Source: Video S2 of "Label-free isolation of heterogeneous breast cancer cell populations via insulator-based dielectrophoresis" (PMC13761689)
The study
The authors build a continuous-flow microfluidic device in which triangular insulating structures shape an applied AC electric field. They test whether dielectrophoresis (DEP), combined with sheath flow around the sample stream, can sort breast cancer cells from blood cells without labels or antibodies.

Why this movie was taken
It is the recording without an electric field for a 1:1 mixture of two human breast cancer lines, MDA-MB-231 expressing LifeAct-GFP (green, mesenchymal-like) and MCF-7 expressing cytoplasmic mCherry (red, epithelial-like). No blood cells are added. The view is the DEP region: the toothed channel at left is the end of the constriction, opening into a wider channel. Flow is left to right; stated rates are 5 µL/min sample and 10 µL/min sheath. Inverted fluorescence microscope, 10× objective, 5 ms exposure; two-channel recordings averaged about 1.4 s between frames of the same channel, but no clock is printed and the movie's real timing is unsure. Scale bar 100 µm.

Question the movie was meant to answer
What paths do the two cell types take on leaving the constriction when no field is applied?

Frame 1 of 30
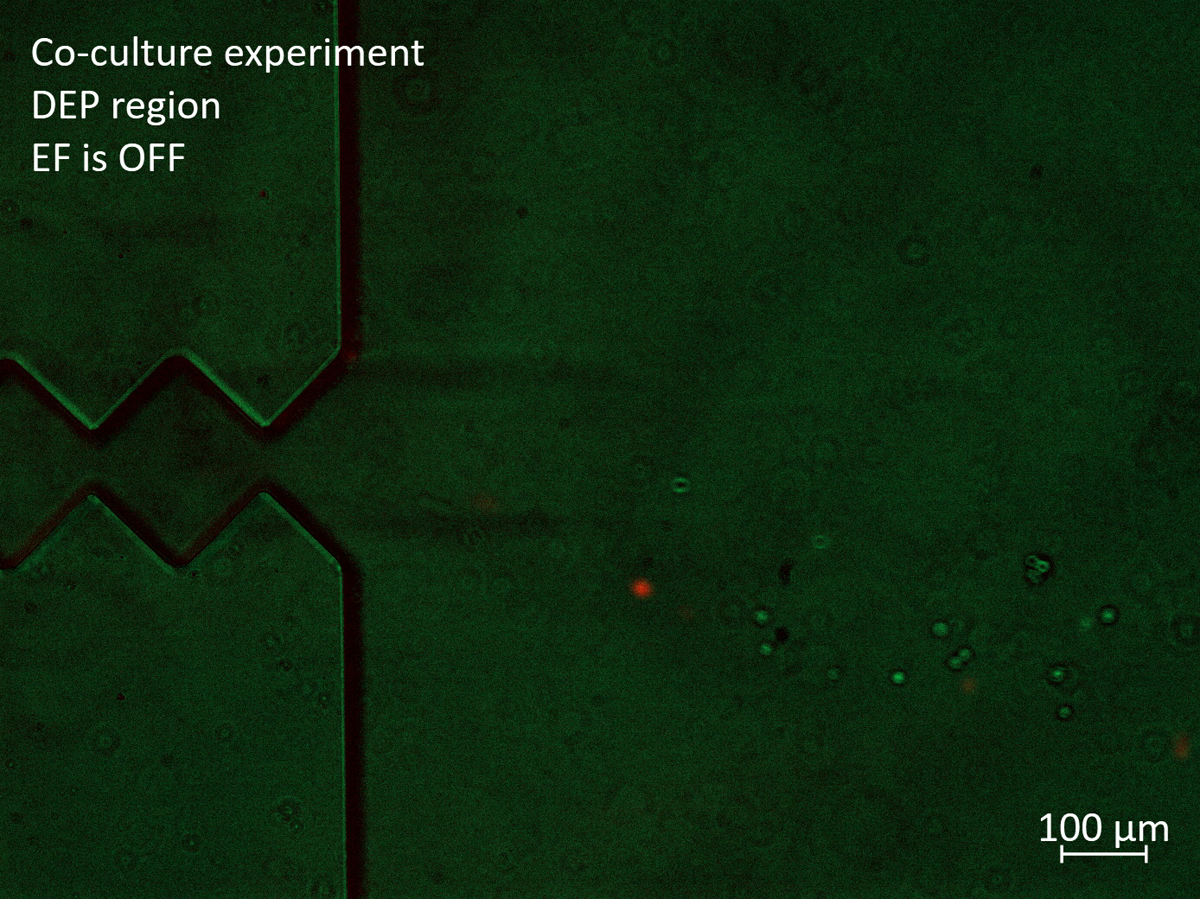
Two human breast cancer lines, detached and rounded into suspension, are being carried passively through a microchannel. MDA-MB-231 cells carry LifeAct-GFP, which binds filamentous actin, much of it in the cortex under the membrane; MCF-7 cells are filled with cytoplasmic mCherry. Suspended cells cannot crawl, and at this scale flow is laminar, so each should follow the streamline it occupies, with some settling possible. An AC field would polarise the cells according to size, membrane capacitance and cytoplasmic conductivity, and the field gradients at the insulating teeth would then pull or push them across streamlines. With the field off that force is absent, so the movie tests where flow alone takes each line.

One MCF-7 cell is caught leaving: a very faint mCherry streak about 145 µm long bows past the last teeth, roughly 7–18 µm off the constriction's axis. Covering that in a 5 ms exposure means about 25 mm/s. The cells already in the wide chamber lie far to the same side, one faint MCF-7 body about 330 µm out, so an off-axis position here needs no DEP. Unequal sheath flow or off-centre entry could explain it. Most are single and round, roughly 15–20 µm across, with a few touching pairs and one small clump.

GFP-channel cells outnumber clear mCherry cells despite the 1:1 mix, but this channel also shows transmitted-light contrast, so not every such object is certainly MDA-MB-231. Faint, blurred mCherry cells probably lie at other depths.

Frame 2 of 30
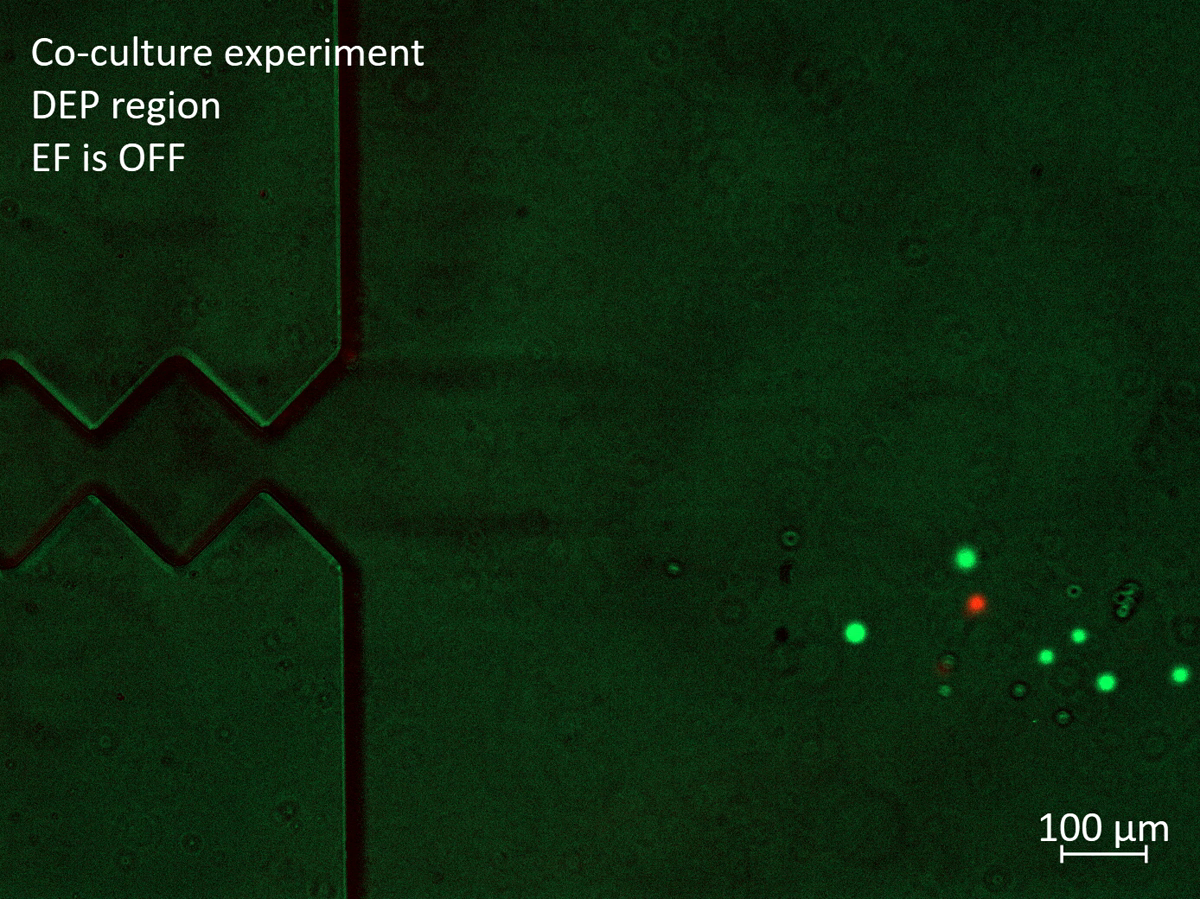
The flow has brought strongly LifeAct-GFP-positive MDA-MB-231 cells into the chamber, where they share one off-axis band with a bright mCherry-filled MCF-7 cell. Six of them shine far more than anything in the GFP channel before. A reporter cannot switch on within about a second, so these are most likely different cells, or possibly the same ones under different illumination.

This weakens my earlier count: many of the dim, ringed objects were probably seen by transmitted light and cannot be assigned to MDA-MB-231. One such ring now lies beside a faint mCherry spot, perhaps a single MCF-7 cell that moved between the two exposures.

A clump again lies off-axis, about 100 µm farther downstream than the last one, but it is probably a new arrival: a body moving at even 1 mm/s would leave the field within a second. No single cell can be matched confidently either. Cells in the wide chamber stay round rather than streaked, so they move far more slowly here than in the constriction. So far, flow alone shows no obvious separation of the lines, though one clear MCF-7 cell is thin evidence.

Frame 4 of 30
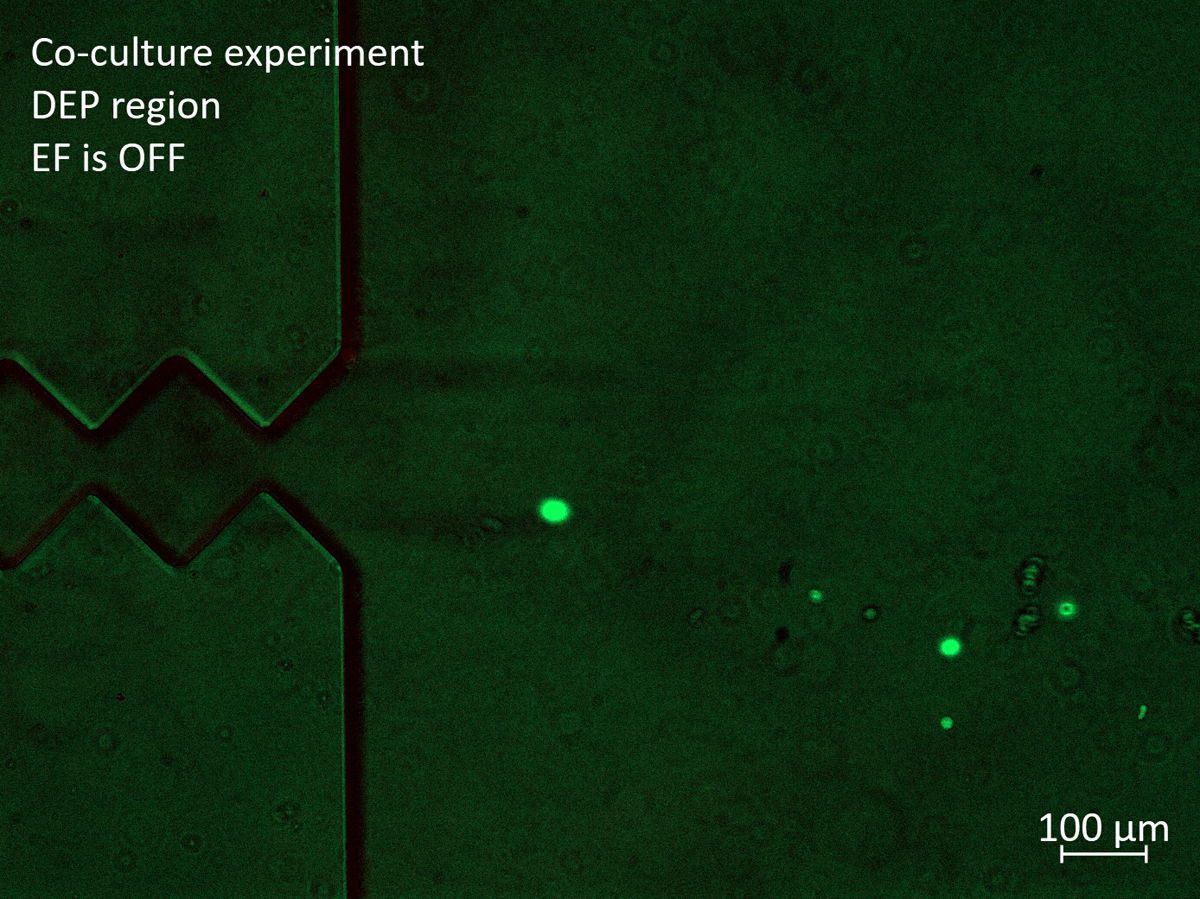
The flow is replacing almost the whole set of cells from one frame to the next, so each frame samples new arrivals on the same streamlines. The bright group from before, including its MCF-7 cell, is gone. Three clumps of ringed cells came through next, with two moderately LifeAct-GFP-positive MDA-MB-231 cells about 190 and 270 µm off the constriction's axis and a faint mCherry trace.

Now a very bright MDA-MB-231 cell lies nearer the constriction exit, about 60 µm off its axis, while others downstream lie about 155–300 µm to the same side. Together they suggest that streamlines leave the constriction off-centre and bend outward as the channel widens, probably under uneven sheath flow. The upstream cell is stretched along the flow, perhaps by movement during the exposure; a touching pair is also possible. No clear MCF-7 cell is visible, so the lines cannot be compared here.

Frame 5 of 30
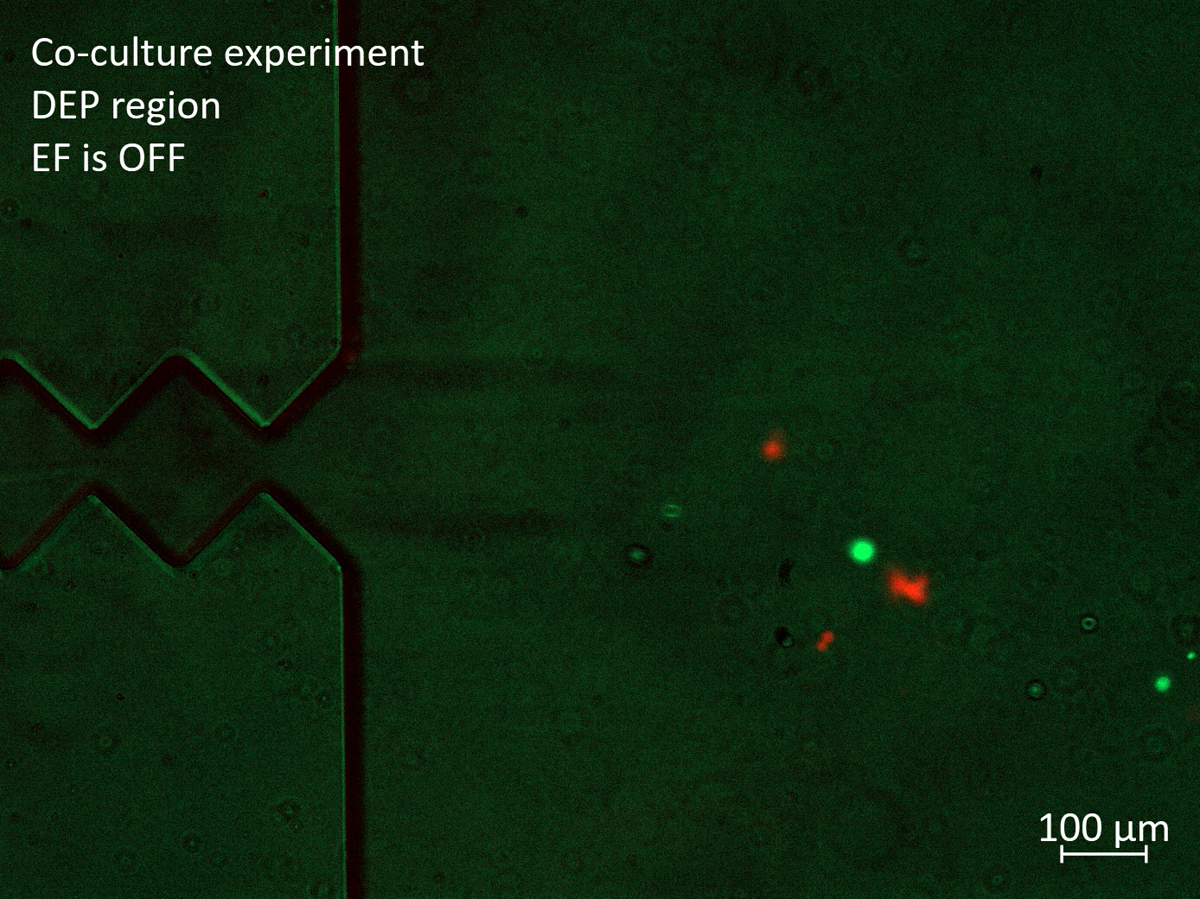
MCF-7 cells now come through clearly, and without a field they travel in much the same off-axis band as MDA-MB-231. An mCherry-filled, several-lobed MCF-7 cluster lies just downstream of a bright LifeAct-GFP cell, with an mCherry pair slightly farther from the axis. A third, blurred MCF-7 object, probably at another depth, lies close to the constriction's axis. The spread within MCF-7 is thus wider than any gap between the lines, as expected if entry position and depth, rather than cell type, set the path.

The cluster and pair probably stayed joined by adhesions that detachment did not break; MCF-7 is known for strong E-cadherin contacts, which MDA-MB-231 largely lacks. Chance contact or, for the pair, late division is also possible. Clusters matter because they would feel a larger DEP force than single cells.

The bright MDA-MB-231 cell could be the earlier upstream one, but turnover makes this unsafe. Two dark bodies beside the stream stay put, so they are probably stuck, not flowing cells.

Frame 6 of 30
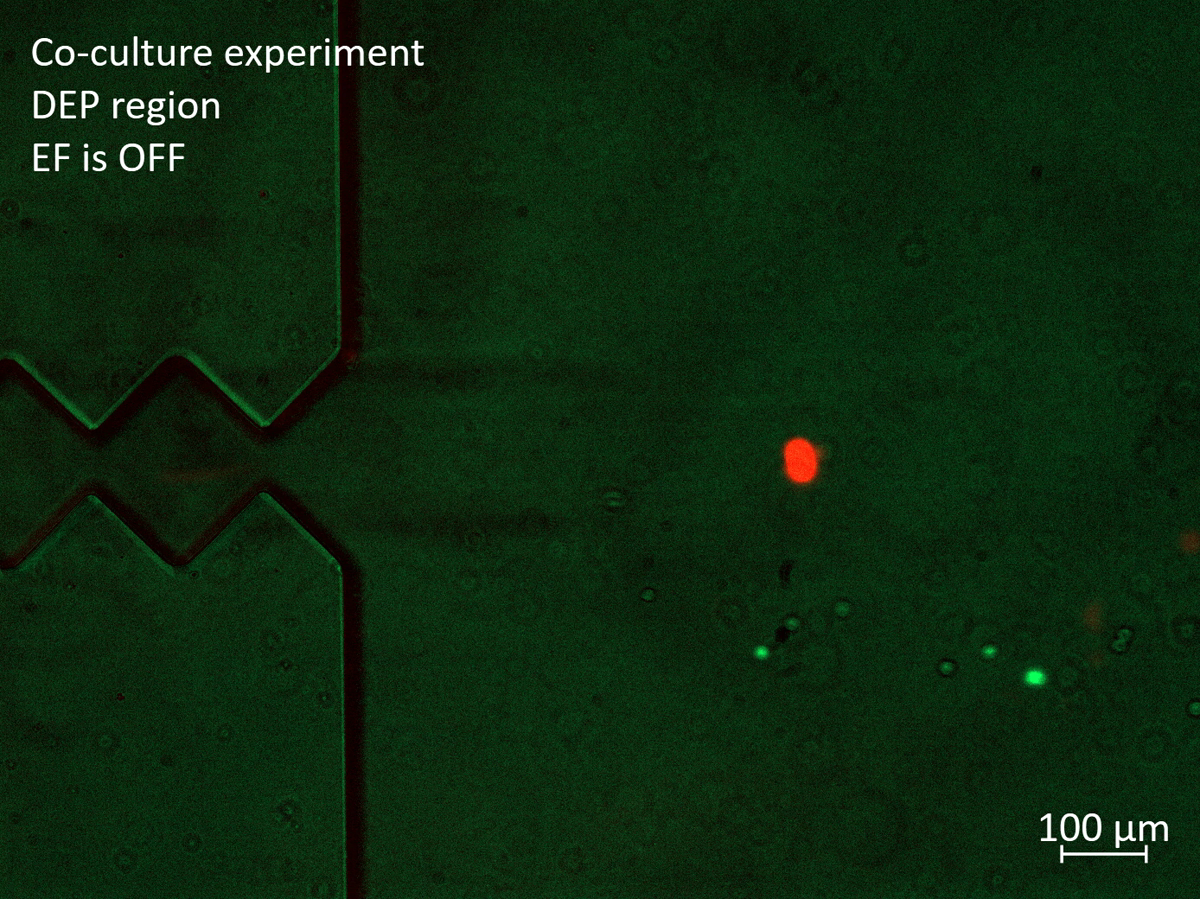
A compact MCF-7 body, probably two or more joined cells at roughly 37 by 53 µm, comes through almost on the constriction's axis, while LifeAct-GFP-bright MDA-MB-231 cells travel over 200 µm to one side. This gap arises without a field, but it does not yet show sorting by cell type: two faint, probably out-of-focus mCherry objects farther downstream lie off-axis. Size could contribute, because the gap between the last teeth is only about 70 µm and so large a body must pass with its centre fairly near the axis, whereas small cells can follow streamlines near a wall. The similarly large off-axis cluster last frame shows that size alone does not decide the path.

A faint mCherry streak inside the constriction is probably an MCF-7 cell smeared by fast flow. It runs about 18 µm off the axis, on the side where most cells later emerge, and curves inward to about 10 µm as it reaches the last gap. About 100 µm in 5 ms means roughly 20 mm/s, plausible in so narrow a channel. Both MCF-7 streaks so far therefore enter slightly off-centre on the same side, which may set their outward course.

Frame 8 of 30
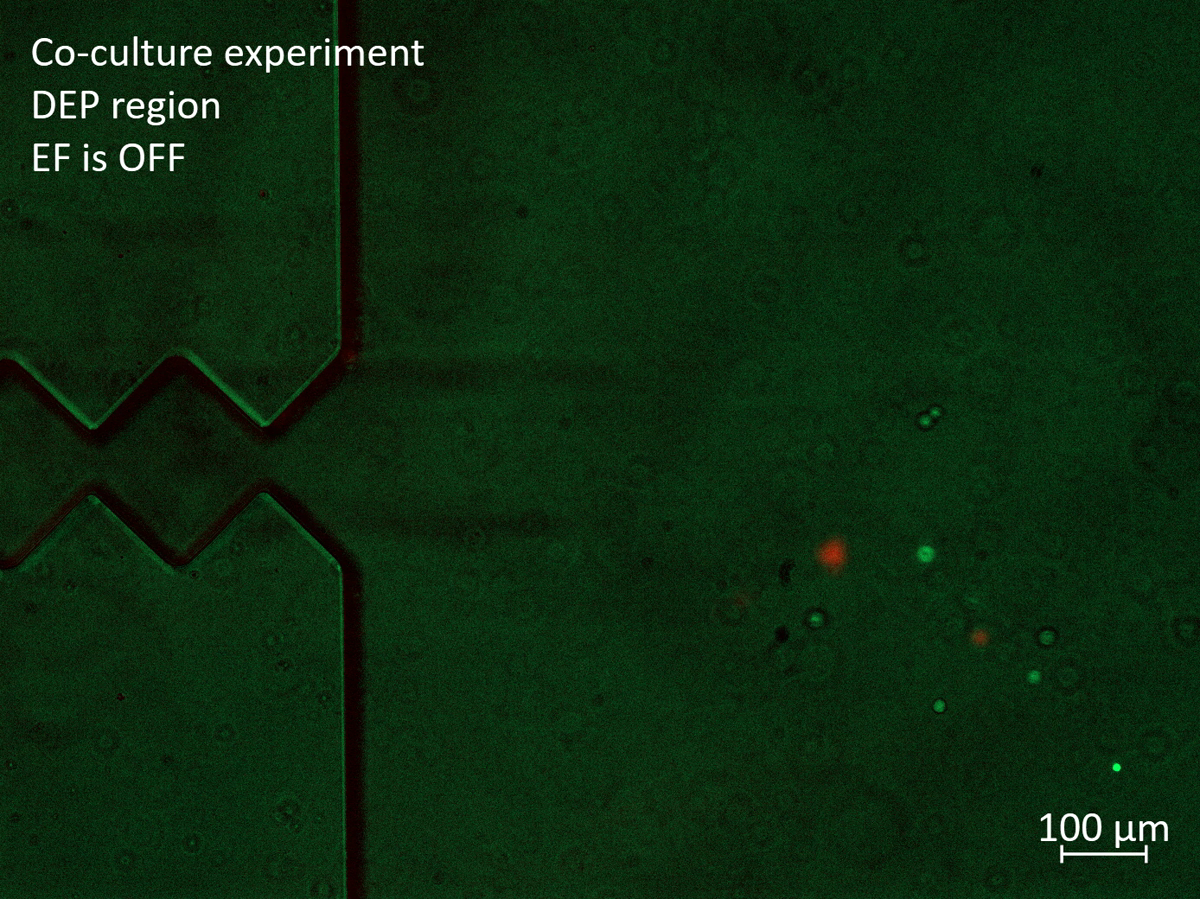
Flow alone brings both lines into the same lanes again, so the wide gap between the large on-axis MCF-7 body and the MDA-MB-231 cells did not persist. That body has been carried away, and two blurred mCherry-positive MCF-7 objects now lie roughly 110 and 210 µm off the axis, each level across the channel with a ringed cell showing GFP-channel signal. The two channels are exposed at different moments, so sideways position is a safer comparison than spacing along the flow.

MDA-MB-231 cells probably spread from about 110 to 280 µm off-axis, so the MCF-7 objects fall inside their range. A bright GFP-positive body only about 8 µm across lies farthest out, about 350 µm; it is probably a fragment rather than a whole cell. Streamlines fan out as the channel widens, so small differences in entry position become large ones. The MCF-7 blur probably means another depth, where flow speed would also differ.

My earlier "one side" picture was too strict: a touching pair lies slightly across the axis, and a single cell passed far over on that side just before. Both are too dim to assign confidently to a line.

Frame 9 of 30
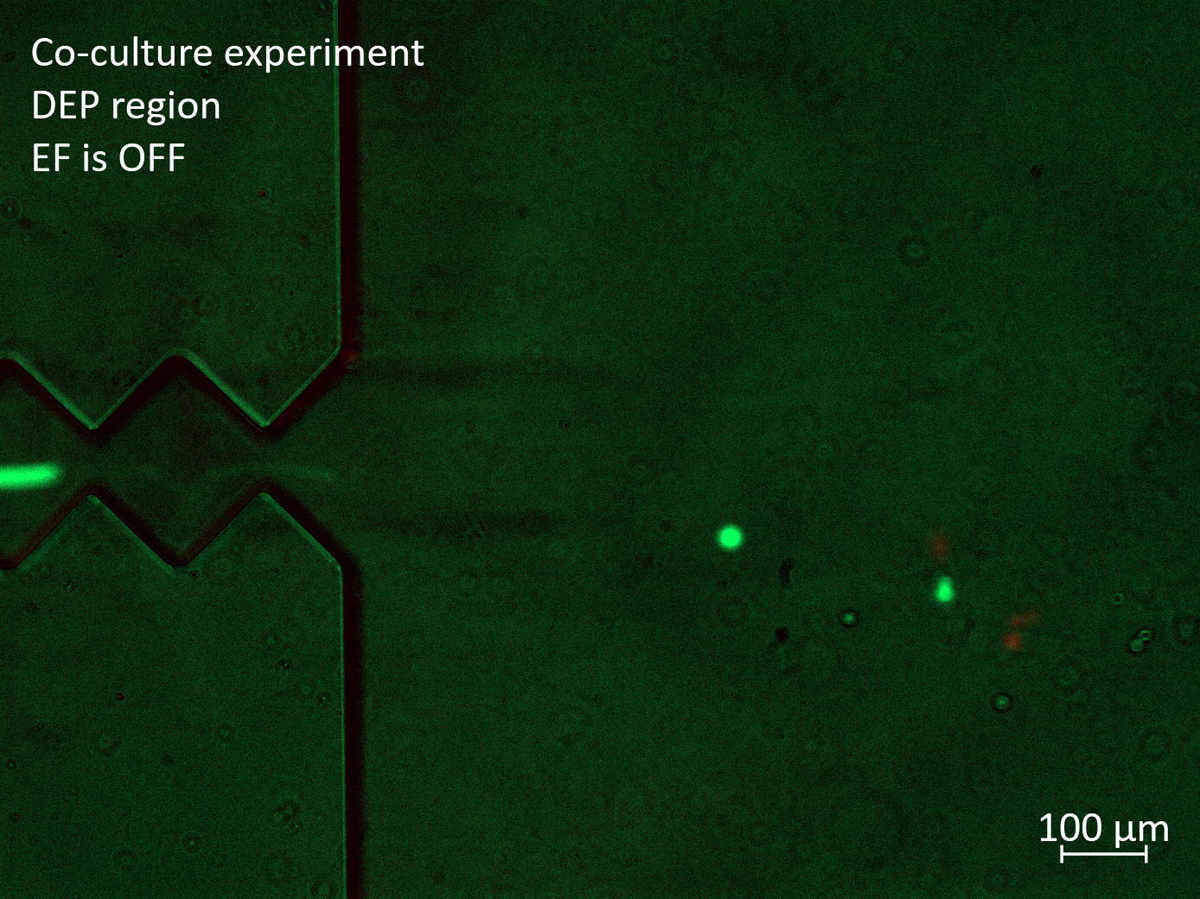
MDA-MB-231 cells are already off-centre while still inside the constriction, which supports entry position as a cause of their later off-axis paths. A very LifeAct-GFP-bright cell there is smeared along the flow, running about 18 µm from the axis on the side where most cells later emerge. Two fainter streaks, probably dim or out-of-focus cells of the same line, follow nearly the same course ahead of it: one in the gap before the last teeth, and one that bows around the last tooth, about 8 µm off-axis at the narrowest point and 17 µm beyond it, as a cell following a curved streamline would. Uneven sheath flow probably displaces the sample stream upstream.

The leading streak's roughly 150 µm length, less one cell diameter, suggests over 25 mm/s, at least as fast as the MCF-7 streaks. In the wide chamber, a bright MDA-MB-231 cell is still round, so the flow has slowed greatly.

Two bright MDA-MB-231 bodies there lie about 90 and 155 µm off-axis, and faint mCherry-positive MCF-7 material about 100–200 µm, so their lanes still overlap.

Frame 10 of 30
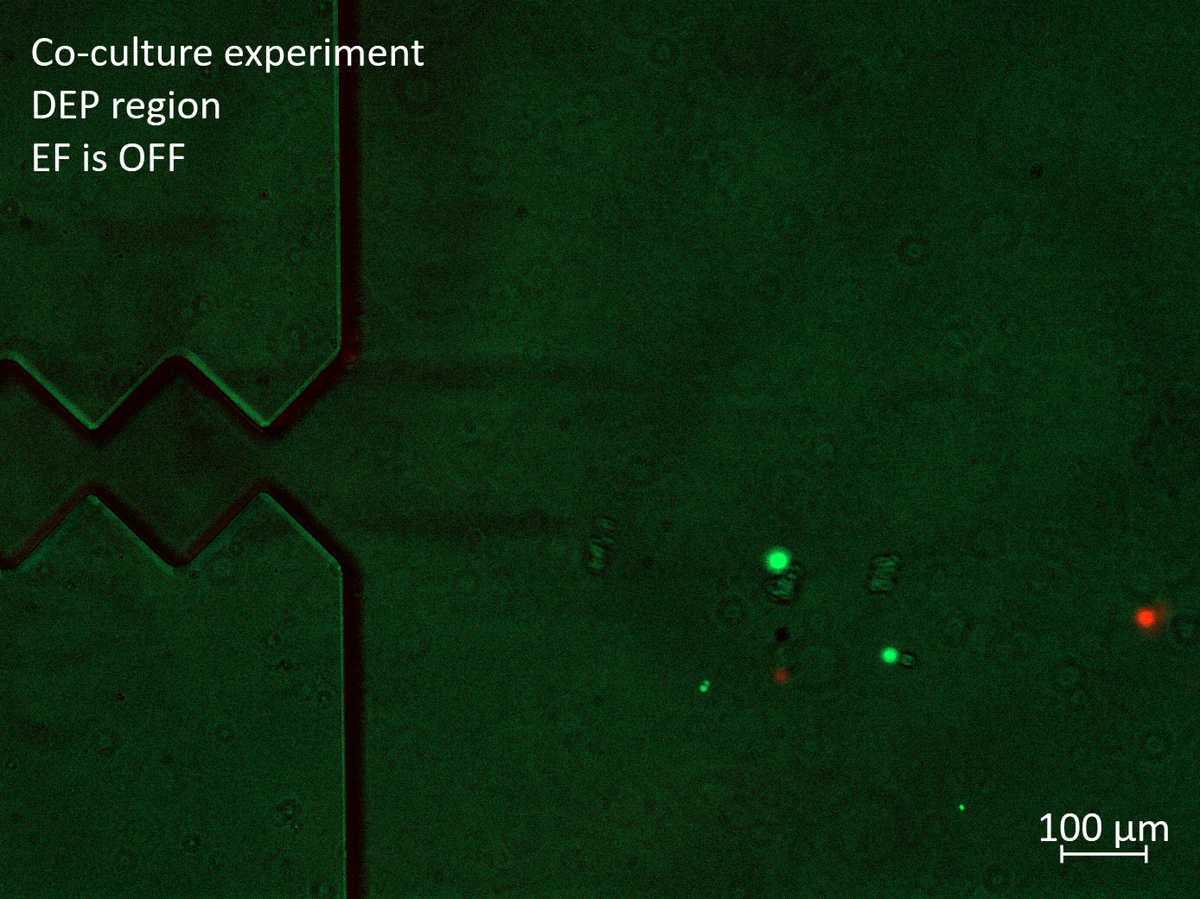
Flow alone again carries both lines through the same off-axis fan. Two LifeAct-GFP-bright MDA-MB-231 cells lie about 115 and 225 µm off the constriction's axis, while a bright mCherry-filled MCF-7 cell farther downstream and a faint one lie about 180 and 250 µm off. Because the lines interleave, they show no field-free sorting. No cell is inside the visible constriction now. At over 20 mm/s each crosses it in about 15 ms, so catching several in one frame and none in the next is what chance alone would give.

GFP-positive specks only about 5–8 µm across, one pair and one single, travel farther out, about 260 and 400 µm. They are probably actin-containing blebs or fragments shed by damaged MDA-MB-231 cells. Such small bodies can occupy streamlines closer to a wall than a whole cell's centre can, which may help put them outermost, though a faint MCF-7 cell was already about 330 µm out in the first frame.

Three striped bodies in the same band are probably clumps or motion-blurred cells seen by transmitted light; they cannot be assigned to either line.

